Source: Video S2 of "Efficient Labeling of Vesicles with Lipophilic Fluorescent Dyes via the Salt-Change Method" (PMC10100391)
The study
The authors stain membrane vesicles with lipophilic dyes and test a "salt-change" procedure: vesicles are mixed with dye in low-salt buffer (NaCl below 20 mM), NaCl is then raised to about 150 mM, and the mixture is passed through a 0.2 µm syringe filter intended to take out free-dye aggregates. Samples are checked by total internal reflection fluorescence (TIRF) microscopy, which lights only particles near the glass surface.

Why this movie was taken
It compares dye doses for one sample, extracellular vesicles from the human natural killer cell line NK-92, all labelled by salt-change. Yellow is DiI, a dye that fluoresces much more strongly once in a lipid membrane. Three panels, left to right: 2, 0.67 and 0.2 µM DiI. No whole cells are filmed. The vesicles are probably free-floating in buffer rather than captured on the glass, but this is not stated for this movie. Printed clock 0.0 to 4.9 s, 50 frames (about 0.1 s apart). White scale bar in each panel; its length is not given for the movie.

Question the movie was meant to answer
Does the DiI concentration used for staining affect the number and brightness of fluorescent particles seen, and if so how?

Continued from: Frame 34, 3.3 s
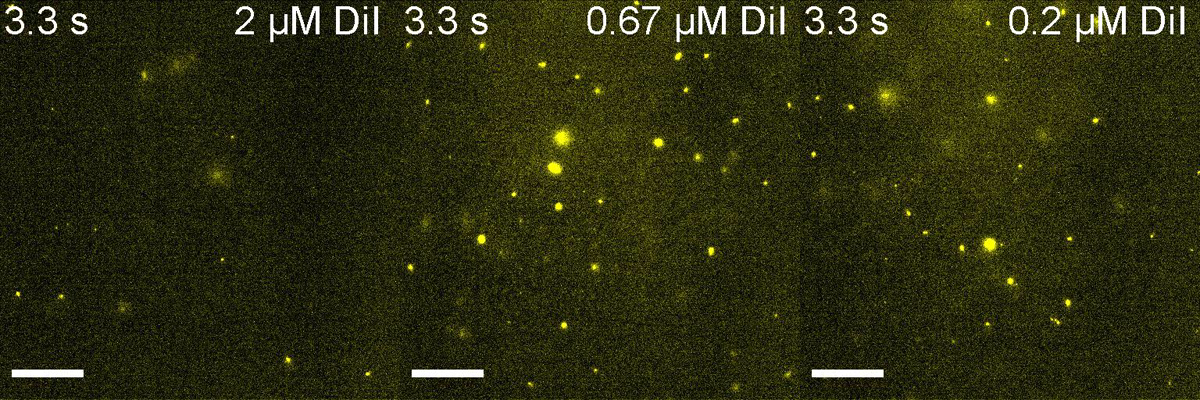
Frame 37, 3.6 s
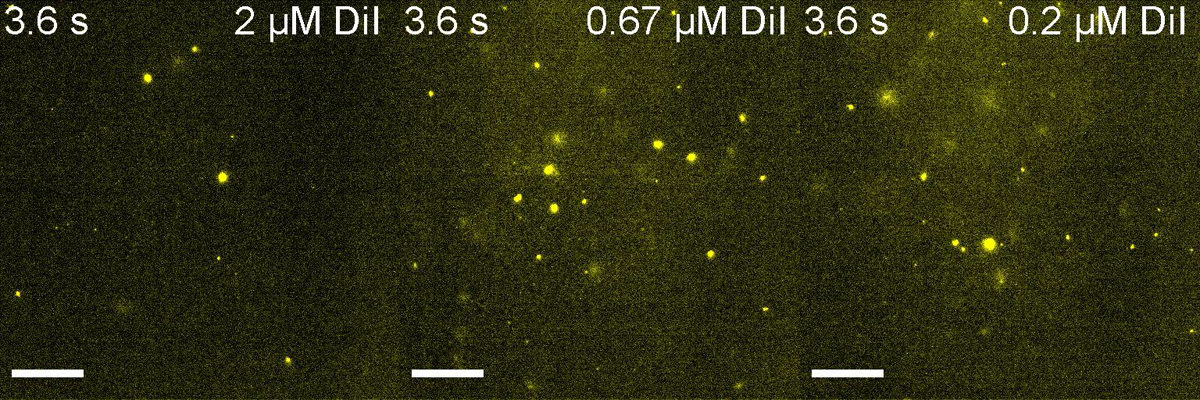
Brownian motion brings two bright particles into focus at 2 µM. The central haze dims at 3.4 s, then tightens into a bright spot by 3.6 s with little sideways shift, while the upper-left particle stays weak until 3.5 s and then brightens. Both now match many particles at the lower doses, so the highest dose can still yield strongly labelled objects. Two small lower particles are lost meanwhile, keeping that sample sparsest. Such slow, bright visitors may be large vesicles, clusters or residual dye clumps.

At 0.67 µM, the pair left of centre diverges again: the upper member peaks at 3.4 s and falls to haze by 3.6 s, while the lower stays bright. Two slow neighbours are therefore favoured, though a loose tether is not excluded. Most of the small particles near the top vanish by 3.4 s, so the gain at 3.3 s was turnover.

At 0.2 µM, a sharp upper particle spreads into wide haze almost in place, again suggesting defocus. The brightest stays fixed.

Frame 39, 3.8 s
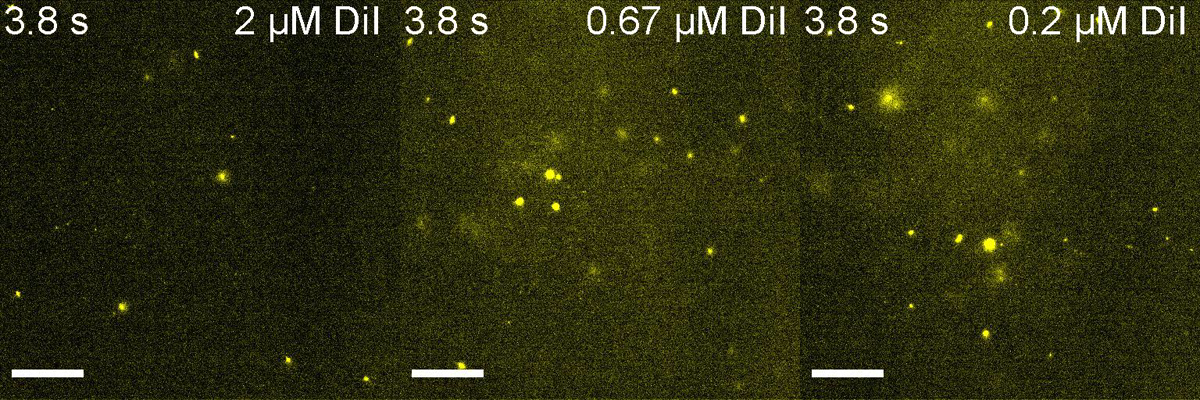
Brownian motion starts to carry both bright 2 µM visitors out of focus, and they dim in different ways. The central one keeps a bright core at 3.8 s but grows a halo around it, as early defocus would produce, whereas the upper-left one shrinks over two steps to a faint spot without obvious widening, closer to what a decaying evanescent field would give. Both effects probably contribute. The upper-left particle's earlier recovery makes bleaching less likely, though not excluded. Meanwhile the lower-left haze sharpens into a bright spot and a newcomer stays at lower right, so turnover is balanced and that sample remains sparsest.

At 0.67 µM, two bright neighbours right of centre dim together almost in place, though one drops sooner, so a shared cause is not required. The upper member of the left-of-centre pair sinks further into haze, while the lower stays bright and gains a small neighbour, again favouring independent particles.

At 0.2 µM, the haze below the brightest particle sharpens at 3.7 s and blurs again, while a lower arrival brightens in place. The brightest stays fixed.

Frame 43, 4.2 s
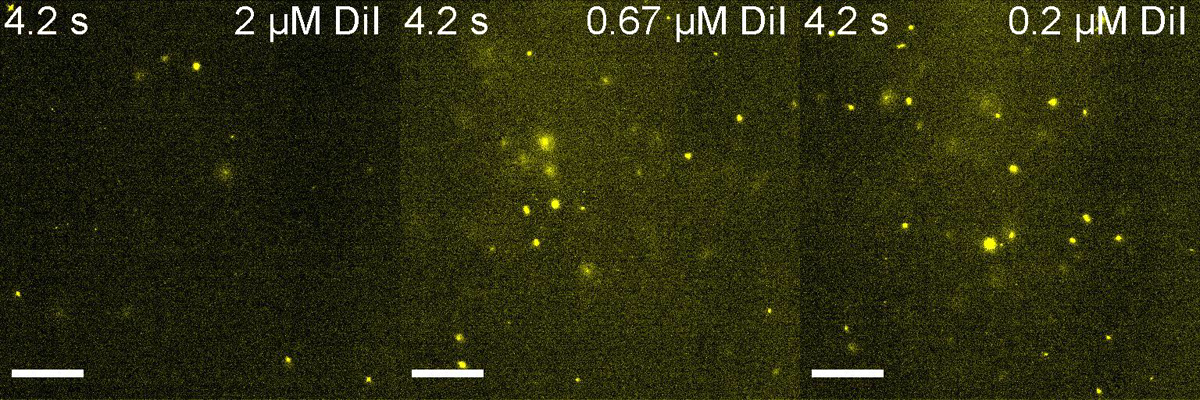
Brownian motion brings a run of small labelled particles into focus at 0.2 µM. One at upper right brightens from faint to strong by 4.0 s and stays, another below it appears at 4.0 s and strengthens almost in place, and more arrive around the brightest, still fixed, particle. Small spots beside the top hazes appear, shift or vanish between steps, while the hazes stay near their positions as their brightness varies. That supports the hazes being larger, slower particles out of focus, since small vesicles diffuse faster.

At 0.67 µM, the pair left of centre swaps roles: the lower member, long bright, sinks to haze after 4.0 s as the upper one brightens. A bright particle below them defocuses and recovers nearly in place by 4.2 s, again arguing against bleaching.

At 2 µM, the central particle sinks to haze by 4.0 s, regains a brighter core at 4.1 s and blurs again by 4.2 s, all nearly in place, as a slow body crossing the focus would. The upper-left one is bright again at 3.9 s, then becomes a faint haze by 4.1 s, while the lower-left particle fades over several steps. A few small visitors near the top barely offset this, so that sample remains sparsest.

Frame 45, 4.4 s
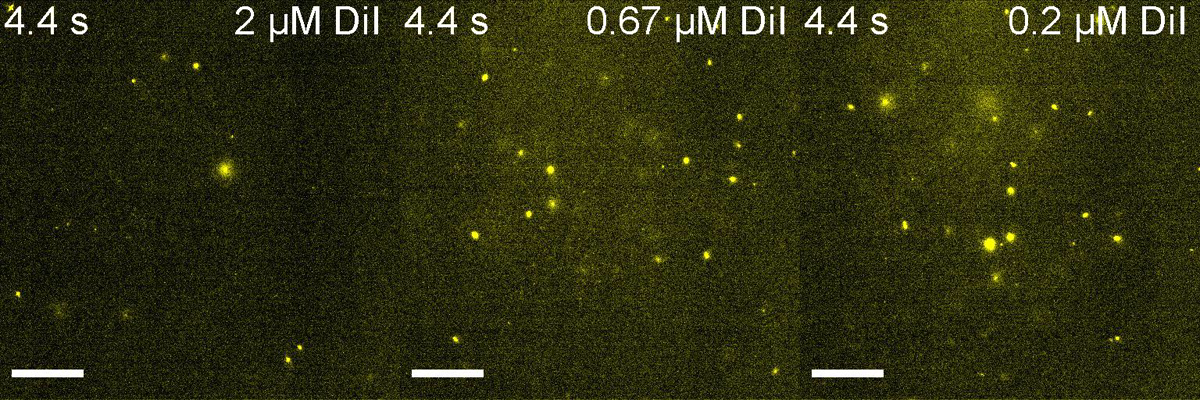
Brownian motion brings the central 2 µM particle back toward focus: it stays hazy through 4.3 s, then gains a bright core by 4.4 s almost in place, with a halo still around it. If it is the same object that peaked near 3.6 s, this recovery argues against bleaching, and its limited sideways wandering suggests a large, slow body or a loose attachment. A clump much wider than 0.2 µm should have been filtered out, so any such cluster may have formed afterwards. One lower-right spot disappears as another arrives nearby, and that sample remains sparsest.

At 0.67 µM, the upper member of the left-of-centre pair fades to haze by 4.3 s as the lower brightens; the lower then shrinks to a sharper spot. The role swap at 4.2 s thus reverses within 0.1 s, again favouring independent neighbours.

At 0.2 µM, particles above and below the fixed brightest one brighten nearly in place and remain, while it holds position.

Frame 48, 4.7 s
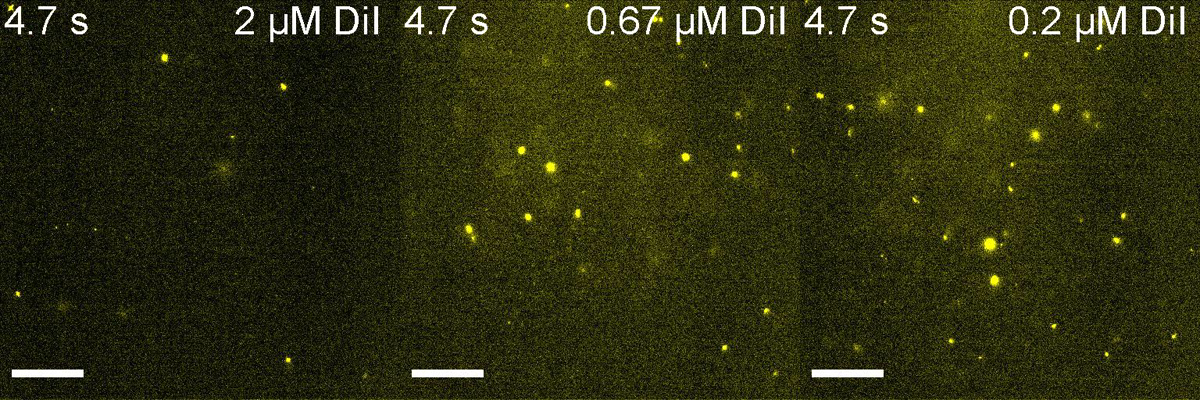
Brownian motion keeps moving labelled particles in depth, and at 0.2 µM the two flanking the fixed brightest particle now go opposite ways. The one below tightens from haze at 4.4 s into a bright spot by 4.7 s, while the one beside it stays bright until 4.5 s and sinks to faint haze by 4.6 s, so each moves on its own. Another small particle appears as a streak at 4.6 s, probably moving during the exposure.

At 0.67 µM, the upper member of the left-of-centre pair does not return. Instead the lower member and a different neighbour, to its left, brighten together until 4.6 s, then both shrink slightly. One such shared rise could be linked motion, but two separate particles rising by chance would look the same; a haze below them fades meanwhile, so the lamp is not responsible.

At 2 µM, the central particle loses its bright core within 0.1 s, leaving haze in place, as a slow body leaving focus would. A spot near the top strengthens and another arrives to its right, yet this sample remains sparsest.

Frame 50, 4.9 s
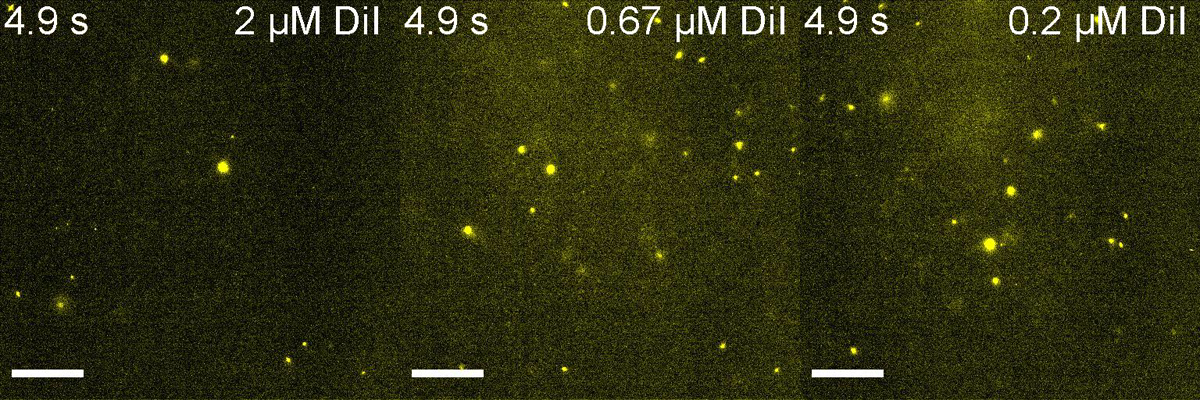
Brownian motion returns the central 2 µM particle to focus once more: its haze gains a bright core by 4.8 s and tightens by 4.9 s, in place. This repeated return fits a slow, large or loosely tethered body, vesicle cluster or dye clump, and argues against bleaching. A spot near the top fades out as small ones arrive lower down.

At 0.67 µM, the neighbour to the left of the long-bright lower member brightens strongly at 4.8 s and falls back by 4.9 s, while the lower member barely changes, weakening the linked motion hinted at 4.7 s. At 0.2 µM, two bright visitors last a single frame, and the particle below the fixed brightest one shrinks.

Through all this turnover, 2 µM stays sparsest, while 0.67 and 0.2 µM look similar in number. Its brightest particles rival theirs, so excess DiI seems to cut particle number rather than staining. Probably surplus dye aggregates with vesicles after the salt rise and the filter removes both, though vesicle loss is not shown and lower doses could include more dye particles.

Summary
NK-92 vesicles take DiI into their bilayers in low salt. Raising NaCl should then make leftover dye clump, so that the filter can catch it. The movie shows only the resulting particles near the glass, not staining, clumping or filtration. From 0.0 to 4.9 s most labelled particles appear, blur or vanish within tenths of a second, without shared drift, as free Brownian particles would; about 30% of moving spots have no counterpart nearby 0.1 s later. Dimming followed by recovery almost in place (2 µM at 0.7 and 1.8 s; 0.67 µM at 2.4 s) fits movement in depth, or replacement, better than bleaching. A few particles stay fixed throughout, including the brightest at 0.2 µM and two clear ones at 2 µM, and keep nearly the same light; they are probably stuck to the glass, though the tiniest fixed points could be camera pixels. Pairs at 0.67 µM mostly changed independently, so I dropped my rigid-cluster idea. Turnover narrowed the dose gap at about 1.0 to 1.3 s, but 2 µM remained sparsest through 4.9 s.

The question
Partly. Dose is associated with particle number: 2 µM shows on average about 5 moving spots per frame (1 to 9), against about 19 (13 to 32) at 0.67 µM and 20 (15 to 27) at 0.2 µM. The fourfold drop therefore lies between 0.67 and 2 µM. Brightness does not rise steadily with dose: typical spots at 0.2 µM are about a fifth dimmer than at 0.67 µM, but 2 µM does not exceed 0.67 µM, and depth, saturation and small numbers prevent firm ranking. In another study, without this salt step, DiI brightness per vesicle kept rising from 1 to 8 µM [PMC10390660]. Excess dye probably aggregates with vesicles and takes them onto the filter. Lipophilic PKH labelling is known to shift vesicles to larger sizes, perhaps by aggregation [PMC7293335]. The movie cannot show that loss, or prove that every spot is a vesicle. One field per dose leaves sampling variation open.

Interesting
First, a 2 µM particle near the centre stays around one place from 0.0 to 4.9 s, within roughly a sixth of the scale bar, alternating between haze and a bright core (3.6, 4.4, 4.9 s). It could be a loosely tethered vesicle or a large cluster; confidence that it is one object is moderate. Three-dimensional tracking on passivated and bare glass would separate tethering from slow diffusion.

Second, diffuse glow is weaker at 2 µM, despite more dye added. Labelled material deeper in solution may have been lost too. Fixed camera pixels look equally bright at all three doses, so display scaling does not explain it, but illumination could differ; confidence is low to moderate. Bulk fluorescence and nanoparticle counts before and after filtration, plus dye recovered from the filter, would test this.

Third, particles span small, fast visitors and broad, slow hazes, notably at 0.2 µM around 4.2 s. This could reflect vesicle size classes, or vesicles versus dye clumps; confidence is moderate for differing mobility, low for identity. Single-particle tracking, a tetraspanin co-label, dye-only and detergent controls would help.

